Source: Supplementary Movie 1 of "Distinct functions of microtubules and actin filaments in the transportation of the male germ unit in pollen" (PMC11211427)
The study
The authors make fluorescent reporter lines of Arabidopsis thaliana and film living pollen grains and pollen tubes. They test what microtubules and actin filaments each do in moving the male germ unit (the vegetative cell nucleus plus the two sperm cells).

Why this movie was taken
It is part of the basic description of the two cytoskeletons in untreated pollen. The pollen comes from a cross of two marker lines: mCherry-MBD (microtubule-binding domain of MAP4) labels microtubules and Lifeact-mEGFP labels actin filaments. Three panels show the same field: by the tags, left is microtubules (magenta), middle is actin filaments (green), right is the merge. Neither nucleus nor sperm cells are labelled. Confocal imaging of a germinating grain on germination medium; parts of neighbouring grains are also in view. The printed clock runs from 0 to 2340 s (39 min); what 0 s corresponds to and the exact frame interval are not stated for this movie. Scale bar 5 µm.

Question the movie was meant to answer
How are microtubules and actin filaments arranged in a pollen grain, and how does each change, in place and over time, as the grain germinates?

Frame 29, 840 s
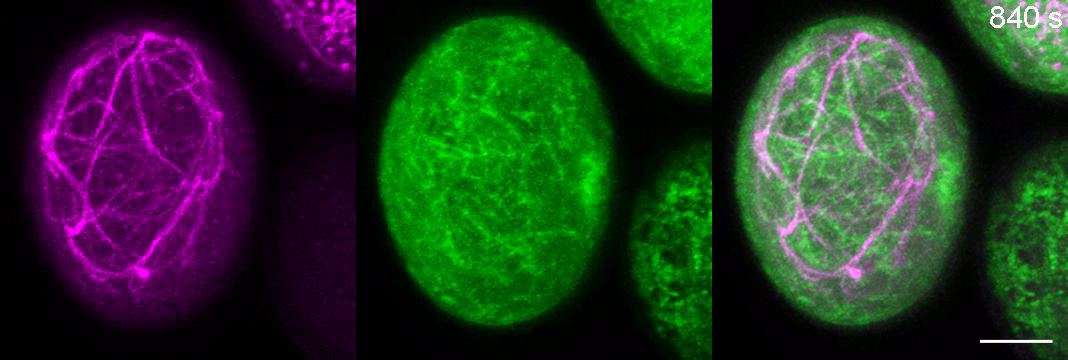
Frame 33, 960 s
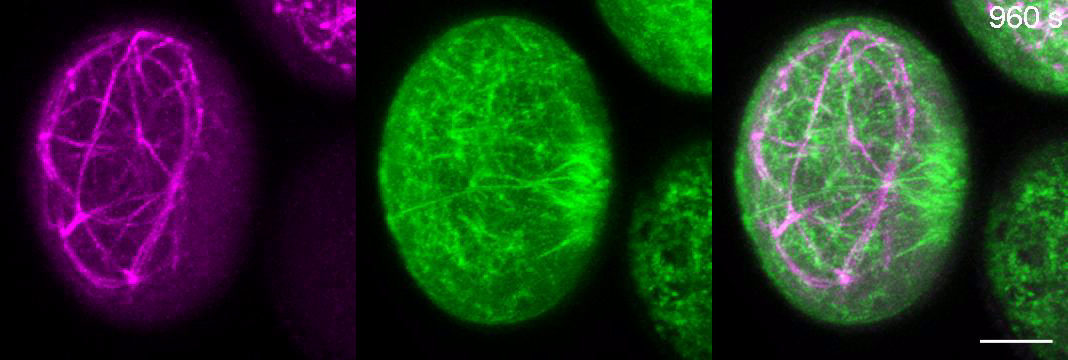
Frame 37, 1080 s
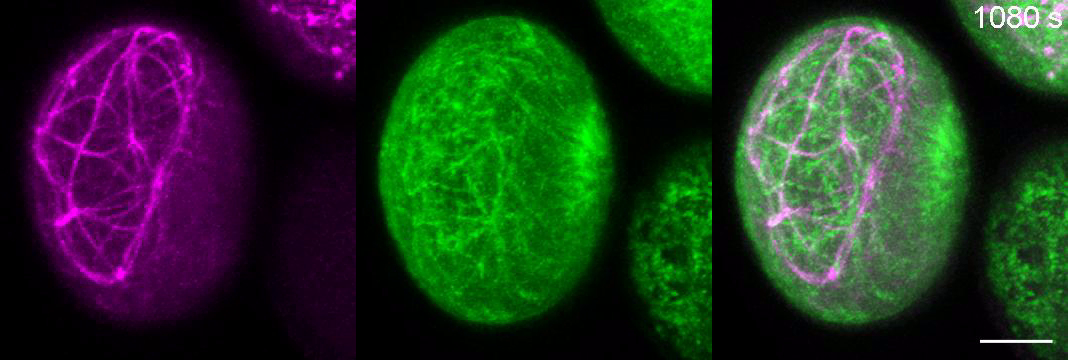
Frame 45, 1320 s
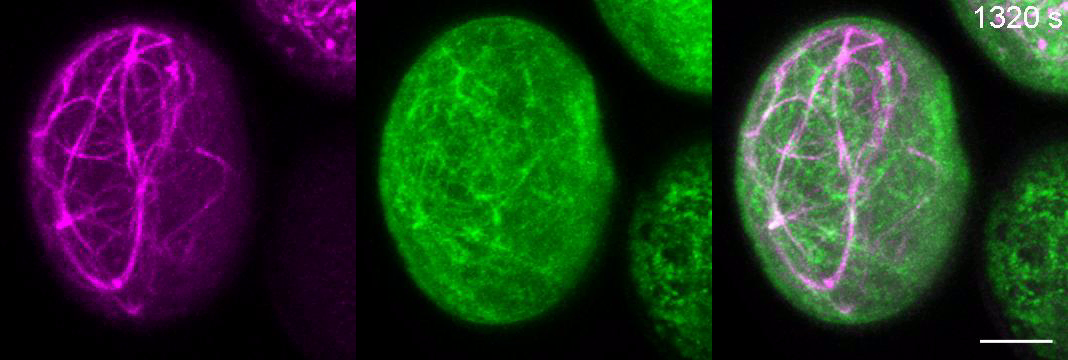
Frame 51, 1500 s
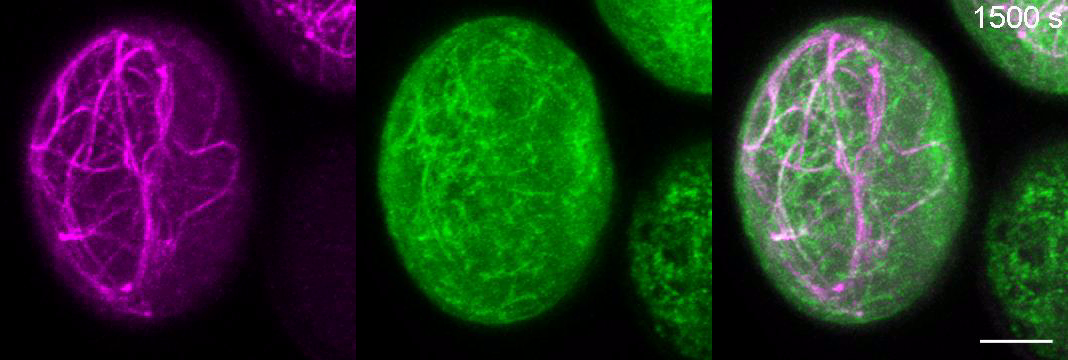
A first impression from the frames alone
A fixed cortical landmark may mark the lower edge of the germination site from the first actin patch to the end. Five events fall within roughly 2 µm of the same point on the flank. The first actin patch appears there (840 s). A corner forms in the grain outline (from 1200-1320 s and again from 1680 s). The microtubule loop or V reaches the cortex there (1320-2040 s). Actin in the neck is brightest there (2160 s), and the last actin patch survives there (2220-2340 s). The cap itself slides away toward the upper end, and the bulge is centred about 4 µm from the first patch. So the mobile cap may be one element and a stationary edge another, for example a wall boundary such as an aperture margin, or a stable membrane domain. That both networks read the same landmark is inference. Positions were estimated by eye from the contact sheets.

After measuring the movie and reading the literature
Pollen membrane dents where the tube will emerge
In the one germinating pollen grain where it could be measured, a shallow dent appears about 15 minutes before the tube, stays still while the actin patch wanders, and sits where the tube comes out; the authors already know of such a dent, and a special fixed landmark at its lower rim is not shown.

First, what could not be tested: wall staining, a membrane marker and further grains with both cytoskeletal markers. The only other actin germination movie gives mixed results.

The reader proposed that one point on the flank, the later lower neck corner, is a fixed landmark for both cytoskeletons. I registered all 40 time points on the far side of the grain and measured position along the outline.

Much of the description holds. The lower neck corner lies at about -0.2 um, the first actin patch is centred at -0.7, and neck actin is brightest at 0.5-0.75 in 4 of 4 time points. The microtubule V is looser, its tip moving between about 2 and -1, mostly 1-2 um inside the outline. The spread is about 3 um. Random positions within an 8 um site do as well in 7% of draws, or 18% for the best four of five within 2 um.

The stationary feature is larger: an inward dent of 0.24-0.51 um with its minimum at 2.8-3.5 um in 14 of 14 time points from 1200 to 1980 s, while the actin peak ranges over 8 um. The bulge comes out centred on it. Lower and upper rims are the sharper equally often (7 and 7 of 15). Against this reading, the red channel at a high threshold scatters, isolated deviations as deep occur elsewhere, the dent fades at 2040 s, and it is narrower than the neck. This is one grain.

The dent itself is not new. Fig. 2f shows the edge receding, and in the review file the authors say the membrane at the germination site first invaginates. A mobile polarity patch, displaced in about half of cases, is published for ROPGEFs. Wall deposition at the site is known, but as a cause of this dent it is untested. What remains is that the dent holds its place while the actin cap slides, in 1 grain, and the unopened 2023 paper may contain it.

In Movie 7 the brightest actin sits at the lower neck corner in 6 of 15 time points before the neck, in two visits, never at the upper corner. It flares there as the neck forms, but after that is there in only 2 of 6 time points and ends elsewhere. In the main movie the cap is at that corner in 2 of 22. A preferred actin rim therefore stays possible but weak.

Verdict: the positions are real but over-read. A fixed germination site with a mobile actin cap fits this grain best; a special lower-edge landmark is not demonstrated. Arc positions of dent and actin in about 20 wall-stained grains would decide it.

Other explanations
(a) A distinct fixed landmark at the lower rim (aperture margin or membrane domain), about 10%. Its needed tests (wall stain, ROP-GEF marker, more grains) could not be run. For: first patch and late neck actin there in 1 of 1 grain; 6 of 15 pre-neck points in Movie 7. Against: cap dwells there in 2 of 22 points; the V drifts; upper rim sharpest as often as the lower (7 and 7 of 15); late actin in Movie 7 leaves (2 of 6). A 2025 paper describes Arabidopsis pollen as having no predetermined site at the apertures.
(b) Selection of coinciding events inside an 8 um site, about 40% as a sufficient cause of the coincidence (compatible with the best explanation): chance 7-18%. Neck corner and neck actin are not independent of each other.
(c) Neighbour contact: about 8% for the dent, 20% for the late lower-side actin. For: visible gaps of 2-3 um just below the site; the lower neighbour is pushed 4-5 px when the bulge forms. Against: gaps hardly change while the dent forms; no neighbour is in view in Movie 7.
(d) Drift, focus or threshold: under 7%. The neighbour moves at most 2.3 px vertically and 0.4 px horizontally before the bulge, and the dent is local. The far side of the target does shift by up to 3.9 px by 2100 s; correcting this makes the dent shallower, not deeper. Against exclusion: red at 0.5 scatters. Focus was not independently tested.

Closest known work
Nearest opened: PMC11211427 with its review file. Same grain, and the authors already state that the germination-site membrane invaginates before protruding. Left as new: only that the dent keeps its arc position while the actin cap slides, in 1 grain. Ruan et al. 2023, cited for the dent, was not found or opened, so it may contain this too.
PMC12043234 (opened): ROPGEF8/9/11 patches of 3-6 um at the future site, biphasic, shifted laterally in about half of cases, drifting within 5-10 um. Same: a mobile early patch, lost and regained. Differs: in the passages read, no cytoskeletal imaging of the site and no fixed rim.
PMC5225640 (opened): SEC3A and wall material (callose, pectin, cellulose) at the germination site or plaque. A possible material for the dent; no cytoskeletal timing in the passages read.
PMC4404733 (opened): Lifeact and ARO1 imaging; vesicles mark the future site, but F-actin polarised opposite it in 35 of 38 grains, unlike this movie. No neck-edge landmark in the passages read.
PMC7859277: search listing only.

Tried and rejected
First Movie 7 outline fit was unusable (noise 0.46 um); mask contours were adequate for neck corners and actin, too noisy for a dent, so its absence there means nothing. Automatic V tracking was dropped after 1740 s (jumps to other filaments) and replaced by a registered ruler read by eye. Neighbour-based registration was rejected because the neighbour creeps about 2 px and is later pushed. Movie 2 was viewed but has no actin. The Movie 7 lower-corner count was made after seeing the movie, and its points cluster in two visits, so no p value is given.

